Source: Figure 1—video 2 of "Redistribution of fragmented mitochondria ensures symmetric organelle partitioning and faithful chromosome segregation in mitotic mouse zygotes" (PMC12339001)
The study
The authors remove chosen proteins from fertilised mouse eggs by Trim-Away (injecting Trim21 mRNA plus an antibody, so that the protein is degraded) and film the first cleavage division, to ask how mitochondria are distributed and passed to the daughter cells (blastomeres).

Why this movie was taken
Myo19 is a mitochondria-localised myosin that acts as an actin-based motor. This zygote was depleted of Myo19 at the pronuclear stage. Left panel: mt-GFP (green, mitochondria). Right panel: H2B-mCherry (red, chromosomes/nuclear DNA) over what appears to be a transmitted-light image. Spinning-disk confocal, Z-projection of eight sections 5 µm apart. The clock (hours_minutes, relative to nuclear envelope breakdown) runs from -03_00 to 05_00. The caption gives 20 min between frames, but the clock and frame counter (0 to 32) suggest about 15 min. No scale bar is visible in the frames supplied. The treatment is not printed on them; it comes from the caption.

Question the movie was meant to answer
How are mitochondria distributed before, during and after the first division when Myo19 is depleted, and how are they shared between the two daughter cells?

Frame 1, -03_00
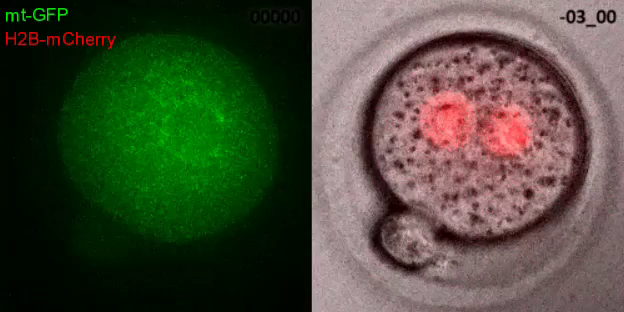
The mouse zygote is in late interphase, about three hours before its nuclear envelopes break down, and its parental genomes are still in separate pronuclei. H2B-mCherry fills two round nuclei that lie close together but have not merged, with no condensed chromosomes resolved. In mouse, the two genomes normally meet only on the spindle after envelope breakdown. A polar body from meiosis sits beside the cell inside the zona pellucida.

Mitochondria in the early embryo are known to be inherited from the egg's stock, with little net replication, so each blastomere depends on the share it receives at cleavage. Microtubules and actin both position them. Myo19, anchored on the outer mitochondrial membrane, links them to actin, and in cultured cells its loss disturbs mitochondrial partitioning at division. Here Trim-Away directs Myo19 to the proteasome, testing whether that link is needed in the zygote.

For now, mt-GFP shows mitochondria spread throughout the cytoplasm as fine puncta, with modest enrichment around the pronuclei, clearest as a rim around one of them. No large clumps or one-sided accumulation are evident, so any depletion achieved by now has not grossly disrupted the interphase distribution, although projection could hide differences in depth. The test comes when the cytoskeleton reorganises for mitosis.

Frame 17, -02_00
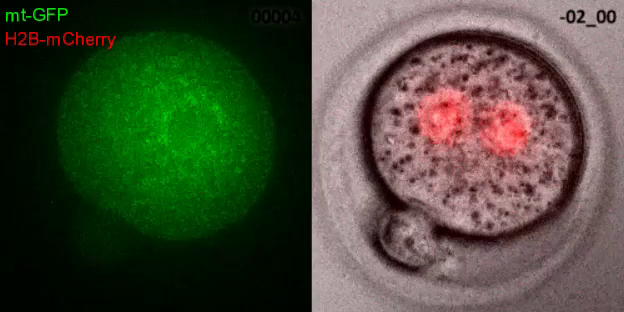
The zygote is still in interphase, probably G2, and is holding its organisation rather than rearranging it. The two pronuclei remain intact and separate, with almost unchanged spacing, and H2B-mCherry still fills them without resolvable condensed chromosomes.

Mitochondria remain fine and dispersed out to the cell periphery. The rim of mt-GFP around one pronucleus is sharper now than an hour ago, with a darker nuclear zone inside it. However, the rim faded partway through the interval before returning, so a slight shift of the pronucleus relative to the imaged sections could explain it as well as real recruitment.

If the enrichment is real, microtubule-based transport is a likely cause, and it would not require Myo19. The same study's untreated zygote has mitochondrial rims around both pronuclei, so a rim belongs to the normal arrangement and says nothing about how complete the depletion is. A rim around only one pronucleus may mean that its partner lies at a less favourable depth. No clumping or one-sided accumulation has appeared.

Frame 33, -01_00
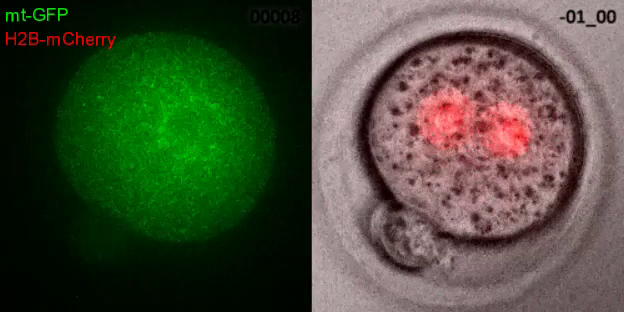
The zygote is still in interphase, with no sign yet of entry into mitosis. Both pronuclei stay separate and keep nearly the same spacing, and H2B-mCherry shows no distinct condensed chromosomes, as expected an hour before envelope breakdown.

Mitochondria keep a persistent local bias around one pronucleus, densest on the side facing its partner, while the rest remain dispersed to the cortex. Its persistence through the hour makes true enrichment more likely than a passing shift in depth, but it does not grow steadily, and the rim is less crisp now. The slightly stronger mt-GFP signal could reflect accumulating reporter or a focus change, so it is not evidence of more mitochondria.

The cytoplasm is mechanically quiet. The dark granules, probably lipid droplets or vesicles, keep their neighbours and shift locally by only about one percent of the cell's width over the hour, so there is no large-scale streaming that would stir mitochondria. A cytoplasmic actin and microtubule network probably holds the contents in place. Mitochondria show no large clumps despite Myo19 depletion.

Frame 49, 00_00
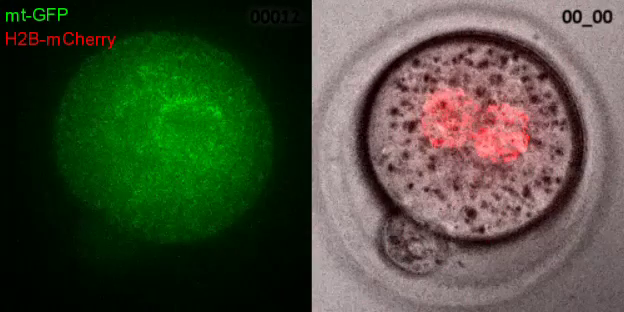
The zygote enters mitosis in this interval. The two pronuclei close the gap between them between about -00_45 and -00_15. Their centres approach by only about a tenth, and both H2B-mCherry areas enlarge at the same time, so swelling as well as movement brings the edges together. H2B-mCherry then breaks from two fairly smooth discs into clumpy, ragged-edged patches as the chromatin condenses. Cdk1 activity probably drives this condensation and the disassembly of the lamina. The envelope itself is unlabelled, so its breakdown is taken from the clock. The two chromosome groups touch but remain distinguishable, as expected before a spindle gathers them.

Mitochondria now form their sharpest boundary so far, a bright arc along one flank of the same pronuclear region, around a dark zone that has become flattened. This zone is smaller than the H2B area, so mitochondria may be entering the former nuclear space or simply overlying it in projection. Early spindle microtubules and dynein could be drawing them in. Most mitochondria are still dispersed, so Myo19 depletion has not blocked this local enrichment, and partitioning remains untested.

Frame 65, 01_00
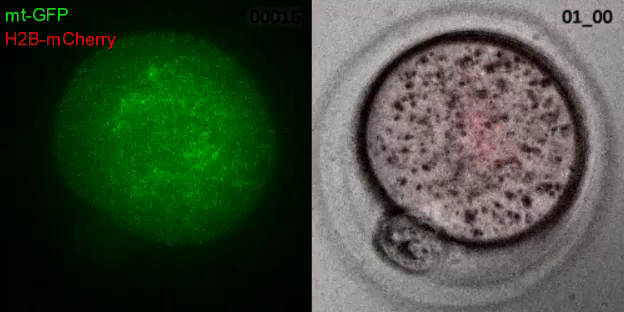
The zygote assembles its first mitotic spindle and brings the parental genomes together. Within 15 minutes the two chromosome groups shrink to compact, still separate clusters. By 00_30 they form one irregular mass with projecting chromosome arms, and by 00_45 a narrower band, suggesting progress from prometaphase toward metaphase. Spindle microtubules, unlabelled here, probably capture and align the chromosomes. At 01_00 H2B-mCherry shows only a faint band in the same place and orientation. The background changed too, so a dimmer or out-of-focus image is likelier than histone loss.

Mitochondria lose the arc around the former pronucleus as its boundary disappears and gather into an incomplete, patchy ring around the presumed spindle. The half of the cell on one side of the chromosome band is only about 8% brighter on average. The same study's untreated zygote also surrounds its spindle with an uneven mitochondrial ring, so this pattern need not reflect Myo19 loss. From 00_15 one compact mitochondrial clump also stands apart from the ring, about three quarters of the way to the cortex and away from the polar body. It may be a local aggregate left behind as the rest gathers. Many mitochondria remain dispersed, and the cell has not begun to furrow.

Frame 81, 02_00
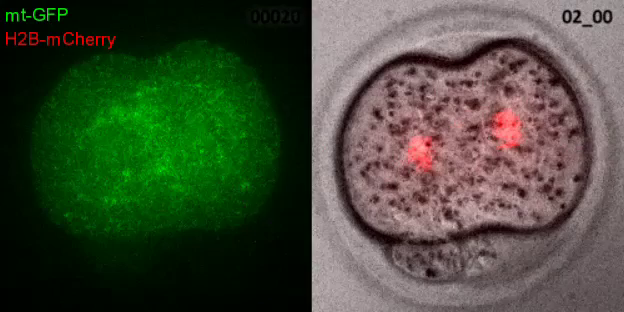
The zygote holds its chromosomes in a ragged metaphase band until at least 01_45, then enters anaphase and begins cytokinesis within the next 15 minutes. Strong H2B-mCherry at 01_15 confirms that the faint band at 01_00 was an imaging effect. Presumably, spindle-checkpoint release let APC/C and separase free the sister chromatids. By 02_00 two compact sets are well apart, with only a very faint H2B speck between them that could be a lagging fragment. The cell has elongated along the same axis and furrows between the sets, deeper opposite the polar body. A RhoA-driven actomyosin ring probably powers this, so Myo19 depletion has not blocked furrow initiation.

During metaphase, mitochondria stay in a patchy ring around the spindle region, and the separate clump persists until 01_45. At 02_00 mt-GFP is brightest in the midzone between the chromosome sets, with an arc beside one set, and the clump is no longer distinct. The two halves still differ by only about 6% in mean signal, in the same direction as at metaphase. In HEK cells, Myo19 loss instead pushes anaphase mitochondria toward the poles and unevenly between the halves (PMC8186483). The midzone enrichment seen here is the opposite of that and resembles the same study's untreated zygote at this stage. Spindle elongation and cytoplasmic flow may place mitochondria there. The open bridge still prevents judging final shares.

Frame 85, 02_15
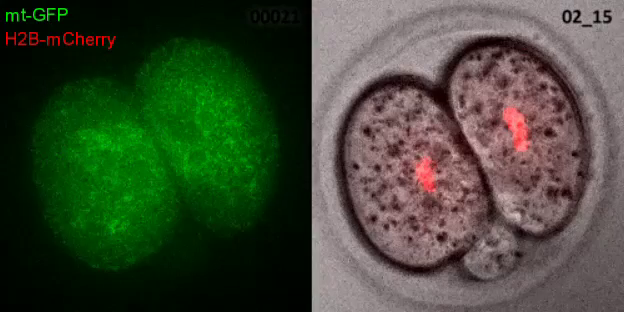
The zygote completes furrow ingression within these 15 minutes, becoming two blastomeres of similar size. Actomyosin contraction and membrane addition probably finish the cleft, so Myo19 depletion has not prevented cytokinesis. A thin midbody bridge could persist unseen, so final abscission is not shown. The polar body now sits in the groove between the daughters, and the pair has begun to turn.

H2B-mCherry marks one compact bar in each blastomere, roughly parallel to the new boundary, as expected in telophase before nuclei re-form. One bar looks about a quarter smaller, but tilt could explain that. No H2B speck is evident between them.

Both blastomeres inherit many mitochondria, and the projected mt-GFP signal divides about 51 to 49, close to the division of projected area. So no gross unequal inheritance is visible, although eight projected sections do not measure volume. The arrangement differs more than the amount. The daughter with the smaller chromosome bar carries brighter patches on two sides of its chromosomes, while its sister looks more even. The patches could be remnants of the mitochondria gathered along the spindle and midzone, viewed at a different angle in each cell.

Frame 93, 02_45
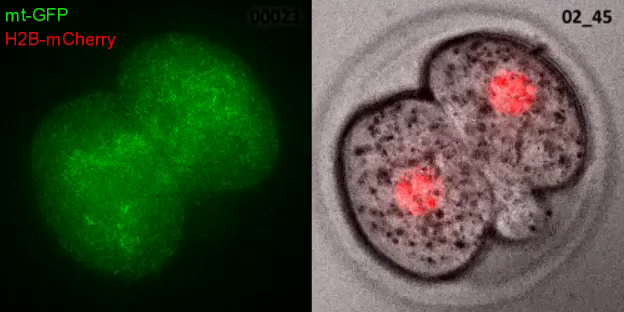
Both blastomeres leave mitosis and rebuild interphase nuclei. The compact H2B-mCherry bars become rounded, mottled nuclei by 02_30 and gain about a fifth in projected area by 02_45, as expected when Cdk1 activity falls, chromatin decondenses and new envelopes import protein. The nuclei are similar in size, favouring tilt as the reason one bar looked smaller, and no separate micronucleus is visible.

The nuclei move about a third farther apart and the pair turns by roughly 20 degrees as the daughters settle against each other. Their shared boundary is hard to trace by 02_45, although clefts remain at its ends. An obliquely viewed contact is likely, but partial furrow regression cannot yet be excluded.

In one daughter, mitochondria remain in two patches flanking the nucleus, so this clustering outlasts the spindle. In its sister, mt-GFP is strongest over the nucleus itself, which suggests mitochondria lying above or below it, and is less patchy. Overall signal still divides almost evenly. The same study's untreated zygote also keeps perinuclear patches after division, more strongly in one daughter at first, so a lasting cluster is not by itself a sign of Myo19 loss.

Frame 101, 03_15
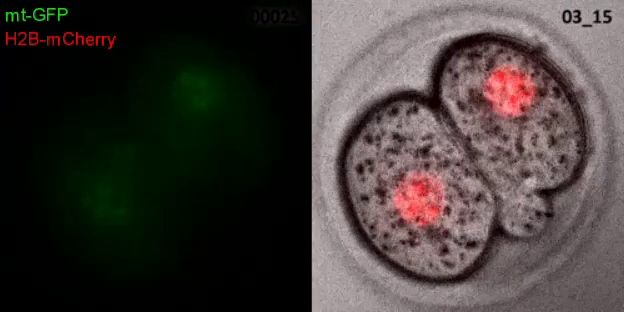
The two blastomeres settle into early interphase as separate, closely apposed cells. A mitochondria-poor seam runs between them at 03_00, and by 03_15 a continuous boundary crosses the whole contact, which makes the partial furrow regression raised in the last note unlikely. Adhesion, probably through E-cadherin, and cortical relaxation would flatten such a contact. The nuclei reach their greatest separation at 03_00, then begin to move back toward each other. They also keep growing, with a diameter about 7% larger than at 02_45, so protein import and chromatin decondensation are continuing, and they are now equal in size.

At 03_00 mitochondria still differ in arrangement: one daughter keeps dense patches flanking its nucleus and a sparse region toward its outer edge, while its sister is filled more evenly and is brightest toward the contact. Clusters also persist after division in the same study's untreated zygote, so slow dispersal may be normal at this stage. The projected signal still divides about 51 to 49.

mt-GFP then almost vanishes at 03_15, leaving only a faint glow matching the nuclei. Both cells look intact, so failed GFP acquisition with leakage from H2B-mCherry is likelier than mitochondrial loss, and this timepoint cannot inform partitioning.

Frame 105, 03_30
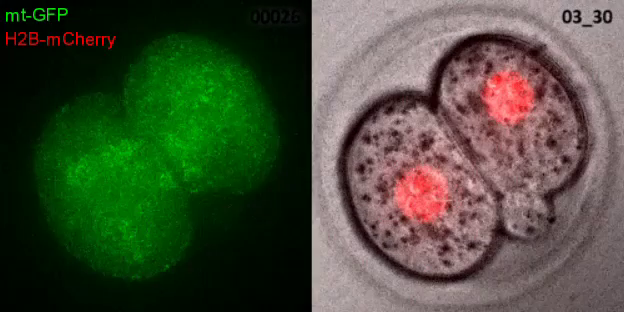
Both blastomeres continue in early interphase with their mitochondria intact. mt-GFP returns at full strength within one timepoint, far too fast for lost mitochondria to be replaced, which supports failed GFP acquisition at 03_15.

The earlier difference between the daughters persists in softer form. One blastomere still has denser mitochondria on two opposite sides of its nucleus and few toward part of its outer cortex. Its sister is filled more evenly with fine puncta, with enrichment over its nucleus and between the nucleus and the cell contact. Dispersal after mitosis therefore takes more than an hour. Perinuclear enrichment lasts at least as long in the same study's untreated zygote, so this slowness need not come from Myo19 loss. The projected mt-GFP signal remains divided almost evenly.

Both nuclei keep swelling, by about 7% in diameter in these 15 minutes, and H2B-mCherry looks rounder and more evenly filled, consistent with continuing chromatin decondensation and nuclear import. They also move closer to each other. The boundary between the cells holds, further supporting completed cytokinesis.

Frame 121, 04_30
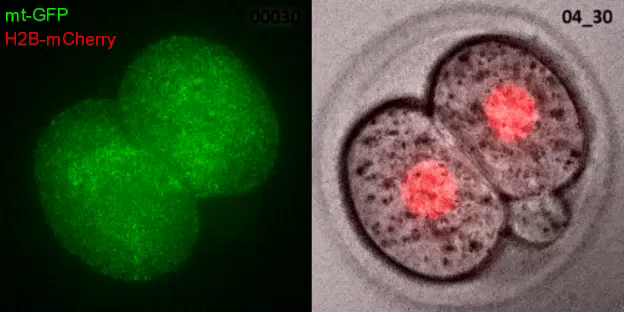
Both blastomeres remain in early interphase, and their nuclei are still being repositioned. The nucleus of the daughter with evenly spread mitochondria drifts steadily from its outer side toward the cell's middle, while its sister's shifts about half as far toward the cell contact, so the two come about 14% closer. Nuclear swelling slows to about 4 to 5% in diameter over the hour. Microtubule and actin forces probably move the nuclei, since mouse embryos at this stage lack centrioles, though cell rotation could contribute. Nuclei also approach again after division in the same study's untreated zygote, so this recentring does not appear to depend on Myo19 status.

The other daughter's mitochondria still show a fading version of their mitotic pattern. A short, dense streak between its nucleus and the contact is brightest at 04_00 and softer at 04_15, when mt-GFP dims everywhere. At 04_30 the overall signal recovers, with weak enrichment still on two sides of the nucleus. The clusters therefore loosen over hours rather than vanish at mitotic exit, as they also do in the untreated zygote. The sister has the higher mean brightness but a smaller projected area, and the total signal remains divided almost equally.

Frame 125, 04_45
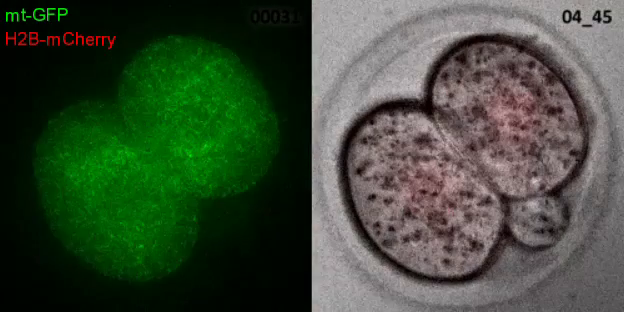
Both blastomeres stay in early interphase, and little about their organisation changes. H2B-mCherry falls to a faint haze in both nuclei at once, but the haze keeps the same two positions. Histones in chromatin turn over too slowly for such a loss in 15 minutes, and neither cell shows blebbing, shrinkage or fragmentation. As at 01_00, a weak or out-of-focus mCherry exposure is therefore likelier than chromatin loss or cell death. Nuclear size and texture cannot be judged here, although the nuclear drift seems to have paused.

Mitochondria remain abundant and finely punctate in both daughters. The formerly clustered daughter still has a diffuse enrichment on the outer side of its nucleus and toward the contact, with a weaker patch at the opposite side, while its sister has brighter puncta between its nucleus and the contact. This soft pattern fits gradual loosening of the mitotic clusters. Whether Myo19 loss slows it, or the shares are unequal, remains unresolved.

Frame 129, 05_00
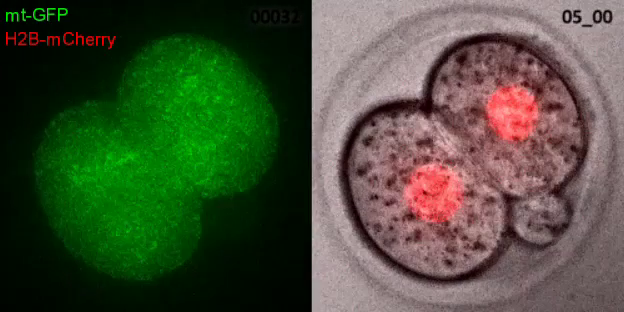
Both blastomeres end the movie in early interphase with intact nuclei. H2B-mCherry returns at full strength in the same two places, too fast for histones to be remade and reloaded, confirming that the fading at 04_45 was an imaging effect. The nuclei are round, with no condensed chromosomes or obvious micronuclei. Cytoplasmic granules overlaid in the transmitted-light image make their mottling weak evidence for nucleolar precursor bodies.

Mitochondria still show a remnant of their mitotic arrangement. The formerly clustered daughter keeps a short, dense mt-GFP streak beside its nucleus, toward one end of the cell contact, while its sister has a broader enrichment around its nucleus. Patchiness is now at its lowest since division and nearly equal in the two cells. The same study's untreated zygote retains at least as much perinuclear enrichment at this age, so weakened actin-based dispersal is not needed to explain the remnant.

In this embryo, then, cleavage completed and both daughters inherited abundant mitochondria. The projected signal divides about 50.5 to 49.5, so Myo19 depletion, to whatever extent it was achieved, was compatible with near-equal partitioning. Volumetric measurement and more embryos would be needed to detect a small bias.

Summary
The embryo inherits its mitochondria from the egg, so motors and the cytoskeleton must spread this stock before cleavage divides it. From -03_00 to about -00_45, this Myo19-depleted zygote kept two separate pronuclei in a quiet cytoplasm with finely dispersed mitochondria and a rim around one pronucleus. The pronuclei closed their gap by -00_15, partly by swelling, and chromatin condensed by 00_00. By 00_45 the parental chromosomes shared a band, presumably on an unlabelled spindle, ringed by patchy mitochondria, with one separate compact clump from 00_15 to 01_45. Anaphase began between 01_45 and 02_00, with mitochondria densest in the midzone, and furrowing was complete by 02_15, probably driven by an actomyosin ring. H2B-mCherry nuclei re-formed by 02_30 and kept swelling, fastest until about 03_45. They separated until 03_00, then approached again. Mitochondria lay in patches flanking one daughter's nucleus but more evenly in its sister, and the patches loosened by 05_00. Losses of mt-GFP (03_15) and H2B-mCherry (01_00, 04_45) recovered within one timepoint, so they were imaging effects.

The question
The movie answers this for one embryo. Before division, mitochondria are dispersed with local perinuclear enrichment (-03_00, 00_00). During mitosis they form a patchy ring around the probable spindle (00_45 to 01_45), the two halves differing by about 8% in mean signal, then concentrate between the separating chromosomes (02_00). Afterwards the two daughters share the projected mt-GFP signal about 51 to 49 (02_15 to 05_00), close to their shares of projected area (about 52 to 53 versus 47 to 48). The study's untreated zygote is similarly balanced, with a similar spindle ring, midzone enrichment and slow loosening. In the Drp1-depleted zygote the same comparison finds about 62 to 38 soon after division, though its overlapping cells make that approximate. So this Myo19-depleted zygote partitions mitochondria nearly symmetrically, unlike Myo19-deficient HeLa and HEK cells (PMC4228054, PMC8186483). Depletion efficiency is not shown, and one embryo in projection cannot exclude a small bias.

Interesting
1. Mitochondria favoured one pronucleus from -03_00 to 00_00, whereas the untreated zygote has rims around both. The parental pronuclei might differ in microtubule organisation or dynein recruitment, or lie at different depths. Moderately sure of the bias, unsure of its cause. Test: full-depth imaging with a parent-specific chromatin mark, with and without dynein inhibition.

2. Anaphase mitochondria gathered in the midzone (02_00), as in the untreated zygote, rather than at the poles as in Myo19-deficient cultured cells. The large zygote might not need Myo19 because its many small, dispersed mitochondria are shared evenly by spreading alone, or residual Myo19 might suffice. Fairly sure of the pattern, unsure of the reason. Test: measure Myo19 protein after Trim-Away, and compare Myo19 loss with acute actin disruption at anaphase.

3. The furrow was deeper opposite the polar body at 02_00, and the polar body sat in the groove by 02_15. Its attachment might locally restrain ingression or help orient the division, or it might simply slide into the groove. Low confidence from one embryo. Test: image cortical actin and myosin in many zygotes, with polar bodies removed or moved.

